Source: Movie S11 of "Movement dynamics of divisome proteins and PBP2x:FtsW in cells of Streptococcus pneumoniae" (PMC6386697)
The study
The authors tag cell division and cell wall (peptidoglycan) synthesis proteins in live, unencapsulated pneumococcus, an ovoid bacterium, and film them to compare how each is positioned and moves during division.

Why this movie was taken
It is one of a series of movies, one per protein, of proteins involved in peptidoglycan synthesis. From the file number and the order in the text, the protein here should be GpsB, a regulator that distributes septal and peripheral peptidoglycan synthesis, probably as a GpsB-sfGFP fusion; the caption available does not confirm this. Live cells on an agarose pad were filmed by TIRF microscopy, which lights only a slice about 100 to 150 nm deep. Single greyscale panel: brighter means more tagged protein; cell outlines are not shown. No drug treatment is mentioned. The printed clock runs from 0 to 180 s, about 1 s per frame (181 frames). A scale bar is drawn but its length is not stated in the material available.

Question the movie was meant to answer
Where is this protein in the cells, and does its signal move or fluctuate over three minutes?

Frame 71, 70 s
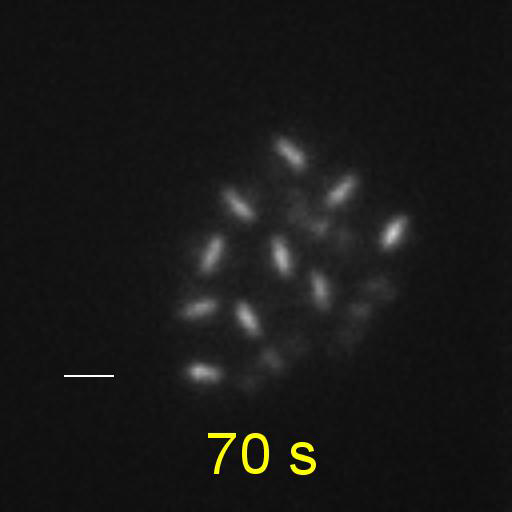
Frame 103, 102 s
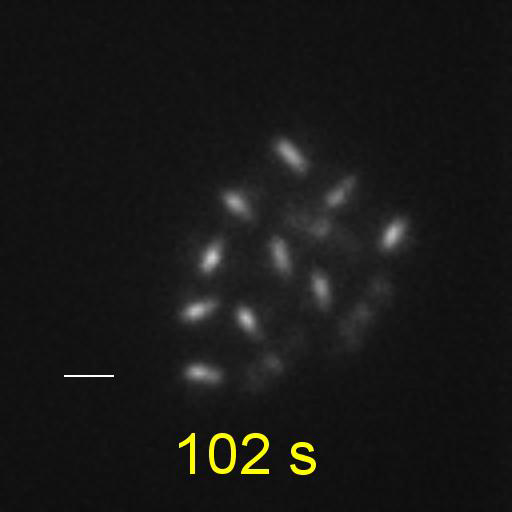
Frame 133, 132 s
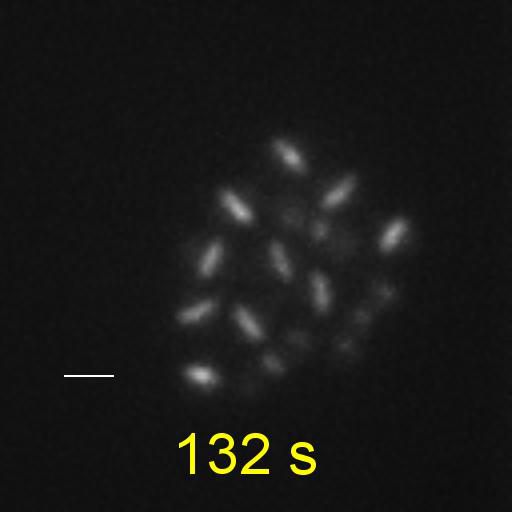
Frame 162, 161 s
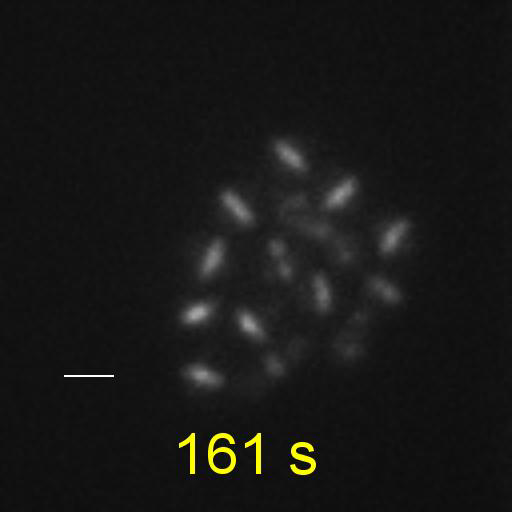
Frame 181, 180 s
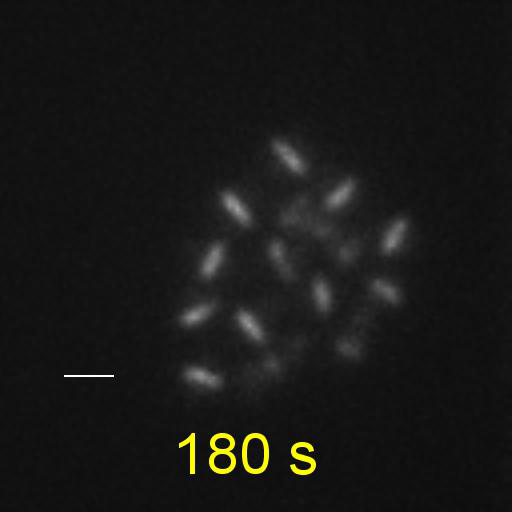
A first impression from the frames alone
Handover from the old septum to two daughter sites caught within three minutes. Seen: a dim central spot with haze gives way to a clear crosswise bar in one half by about frame 150 and a weaker site in the other, while the centre fades into the haze. The new sites brighten in place, and no band slides outward. Inference: molecules leave or bypass the old site, travel through a mobile pool and are captured at sites already marked by another protein. In earlier work on pneumococcus, FtsZ and EzrA move to the daughters' equators, so arrival by local capture after a delay would place this regulator relative to them. Tilt of the cell into the lit slice could contribute to the rise.

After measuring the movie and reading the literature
Division protein fades midcell, appears at daughter sites
In one late-dividing pneumococcus, the cell-wall regulator GpsB fades at the old division site while two new sites brighten in place, one about half a minute after the other; the source paper already plots the first of these rises.

As a pneumococcus finishes dividing, its wall-building proteins must leave the closing septum and assemble at the equators of the two daughters. The first reader thought one dim cell in Movie S11 was caught doing this. In that cell the pixels agree; in the movie as a whole it is one full case among three dim cells of this kind. A second cell shows small, unequal rises, and a third loses its centre with no rise at the sides.

In the full case the old centre falls from 24.8 to 16.3, the level of the haze, while one daughter site rises from 14.3 to 59.7 and the other from 12.1 to 36.5. The second follows by 30-39 s at matched gains of 8 to 20, with wider uncertainty at lower gains. The centre had begun to fade well before frame 93. The first bar may fill unevenly, but the early asymmetry is only partly outside that of ordinary bars.

No band is seen to slide. The sites start near their final places and the lane between stays flat. An injected band of about a fifth of the gain would have been noticed; a weaker one mostly would not. Tilt is a poor main cause because both halves rise while the centre falls, but another cell loses about 40% of its lit signal with no handover, so geometry may contribute.

Where the protein came from is untested. Changes at the centre and the new sites are not correlated second by second, and the gain is about six times the visible loss. The arriving protein was mostly outside the lit slice, either on the deep, nearly closed septum or in the cytoplasm. That other proteins had already marked the sites is an inference from the paper's FtsZ and MapZ data. MltG in S12 offers one similar cell, but only after correcting for bleaching.

The paper holds the main point. SI Fig. S19A plots the rise at this exact site, including the bump at 90-100 s. SI Fig. S4I shows late relocation in 395 cells, SI Fig. S2 shows that the fusion strain grows normally, and the text says GpsB was not detected in nascent rings. What remains is the same-cell fading centre, the lagging sister and the mass balance in one cell. Full-depth, two-colour imaging of many cells would be needed before calling these properties of GpsB.

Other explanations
1. Tilt, sinking or a change of contact with the lit slice as main cause (about 12%). For: lit signal of cell R rises 64%; cell at (281,254) loses about 40% with no handover (3752 to 2234), so lit signal changes without transfer. Against: rigid tilt should raise one half and lower the other; sinking should raise centre and haze, yet the centre falls and valleys stay flat. As a contributor to size or timing it is not excluded.
2. Coherent band sliding out from the septum (about 5%). For: FtsZ travels outward with MapZ in this paper. Against: no peak crosses the lane. A band under about amplitude 10, or one outside the lit slice, is not excluded.
3. Bleaching, scaling or drift (under 3%). Bleaching cannot make a rise; the field falls about 7%; drift was removed; the low background of the first frames precedes the event.
4. New synthesis as main source (under 5%). The fast local rise with other cells flat or falling makes it unlikely; untested.
5. Two neighbouring, already separated cells (about 5%). No outlines are shown. Alignment, spacing and the paper's label 'equatorial' favour sister halves, but separation cannot be judged.

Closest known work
PMC6386697 (source; passages, figures and SI opened) is nearest. Same: the upper site's rise in this cell, late relocation, no nascent-ring stage. Left as extra: same-cell fading centre, lagging second site, lit-mass balance, in 1 cell.
PMC8687745 (opened by passages): MapZ-guided outward FtsZ over about 9 min; EzrA-GpsB interaction; no GpsB arrival timing in passages read.
PMC3983041 (opened by passages): GpsB at the pneumococcal septum and needed for StkP localisation; no transfer timing in passages read.
PMC6335420 (opened by passages): GpsB is cytosolic and adapts wall enzymes; shuttles in Bacillus; compatible with a soluble pool, not this event.
PMC6168285 (abstract only): S. aureus GpsB at midcell, co-constricting.

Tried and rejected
Sigmoid timing: the lower site's midpoint hit the bound (230), upper midpoint interval 136-187, so matched gain thresholds were used. Low thresholds gave wide lag intervals (12-65 s). Increment correlation as evidence of transfer: none found. Patchy start: largest early asymmetry 0.37 against at most 0.19 in ordinary bars, but other early values (0.20, 0.23) are close to that range, so it was demoted. Late-minus-early maps of S12, S13, S15 served only to find candidates. S2 as a sliding control shows flank signal next to the ring but no complete outward track to the equator, so sensitivity rests on injected bands.

